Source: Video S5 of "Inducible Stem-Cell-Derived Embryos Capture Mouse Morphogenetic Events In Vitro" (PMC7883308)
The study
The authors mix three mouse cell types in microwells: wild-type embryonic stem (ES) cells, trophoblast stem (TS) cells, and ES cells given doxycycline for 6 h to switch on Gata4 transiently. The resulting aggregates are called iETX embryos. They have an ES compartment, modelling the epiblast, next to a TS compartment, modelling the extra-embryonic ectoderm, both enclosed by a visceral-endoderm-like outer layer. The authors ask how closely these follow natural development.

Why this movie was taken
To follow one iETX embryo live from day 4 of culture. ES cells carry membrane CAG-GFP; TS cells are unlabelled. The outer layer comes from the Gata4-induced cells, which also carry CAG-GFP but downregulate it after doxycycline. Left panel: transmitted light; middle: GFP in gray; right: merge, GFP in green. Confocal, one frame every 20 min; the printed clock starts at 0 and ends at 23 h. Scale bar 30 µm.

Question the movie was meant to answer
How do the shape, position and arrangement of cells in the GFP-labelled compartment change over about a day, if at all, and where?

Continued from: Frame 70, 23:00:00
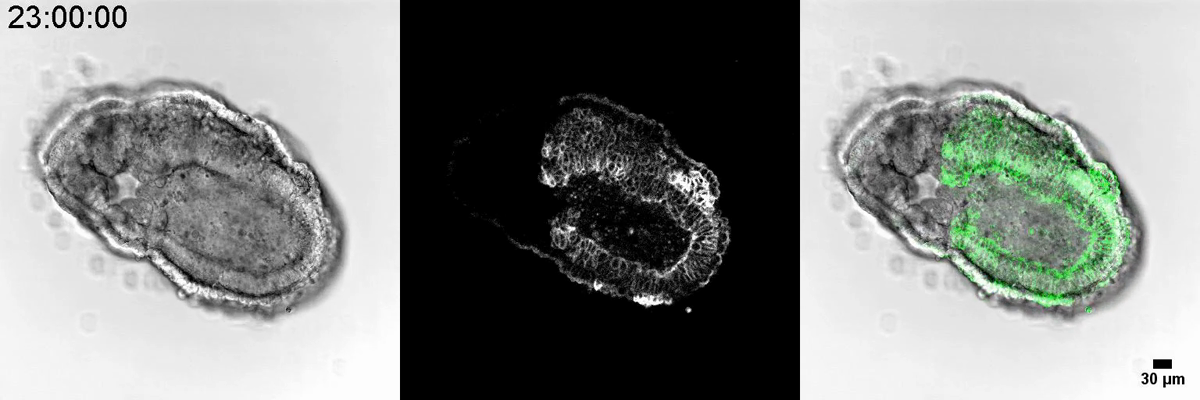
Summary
The iETX embryo is built like an early post-implantation mouse embryo: an ES-derived epithelial cup encloses a lumen, abuts a TS compartment, and is wrapped by a visceral-endoderm-like layer. From 0 to 10 h the cup stays a pseudostratified epithelium, with tall radial cells and a GFP-rich apical rim; small groups of rounded or bright cells stay confined to its tips at the TS boundary, and look different as the structure tilts. From about 8 to 21 h the cup lengthens by roughly 100 µm without thinning of its wall, so cell division probably contributes alongside lumen growth. From 13:20 to 15:00 the flank opposite the GFP strand loses columnar order at its TS end. Rounded cells pile up basally there, under the outer layer, and the pile then extends toward the far wall while cells near the lumen stay radial. By 23 h this flank is multilayered and about 1.7 times as thick as the other, and the lumen beside it has narrowed somewhat. In the mouse embryo, Nodal, Wnt and BMP drive posterior epithelial-mesenchymal transition (EMT), and related models made this way reach gastrulation at about day 5 [PMC9534772]; a similar process probably acts here, though no signalling is visible.

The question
The labelled compartment changes shape, by elongating, and changes organisation on one side only. At 10:00 both flanks are columnar. By 15:00 the flank opposite the GFP strand has stacked, rounded cells near the TS boundary, and between 16:00 and 21:40 loosely packed cells come to fill its basal side toward the far wall. Their bright leading group moves from about 200 to 280 µm from the TS end between 17:20 and 21:40, while the cup lengthens by some 45 µm, so growth carries part of this advance; it then stops. The strand-side flank, apart from its tip, and the far wall remain largely epithelial. This placement and order fit primitive-streak-like EMT, which in the embryo extends from proximal to distal [PMC6450669], with cells gathering between epiblast and outer layer. The movie answers partly: the local, lasting rearrangement is clear, but EMT and migration are inferred. I traced no exiting cell, and one section leaves folding or oblique cutting possible.

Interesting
1. A GFP-bright cluster stands at the leading shoulder of the thickened flank from about 17:20, and is densest from 22:20, at about three times the signal of the wall. It could be mesoderm-like cells, endoderm-like cells about to enter the outer layer, or a high-GFP clone. Low confidence. Test: sparse nuclear labelling with 3D tracking, then staining for Brachyury, Foxa2 and Sox17.

2. Outer-layer patches beside the strand-side flank stay GFP-bright (10:00, 18:00, 23:00), roughly opposite the disordered flank. They could mark an anterior-visceral-endoderm-like domain, incompletely silenced cells or stray ES cells. The brightest patch does not move toward the TS compartment over 10 h, unlike the migrating Cer1-GFP cells in the study's companion movies, so a migrating domain is unlikely; one that has already settled is not excluded. The persistence is fairly sure; the meaning is a guess. Test: a Cer1 or Lefty1 reporter, and ablation of the patch.

3. A small two-lobed GFP-positive body appears in the lumen at 05:40 and is nearly gone by 12:40; a single round cell follows beside the strand-side flank from 16:00 to 17:00. Apical shedding and death of epiblast-like cells, perhaps by cell competition, would fit; drift through the plane remains possible. Moderate confidence in shedding. Test: a live caspase reporter with full z-stacks, and caspase inhibition.

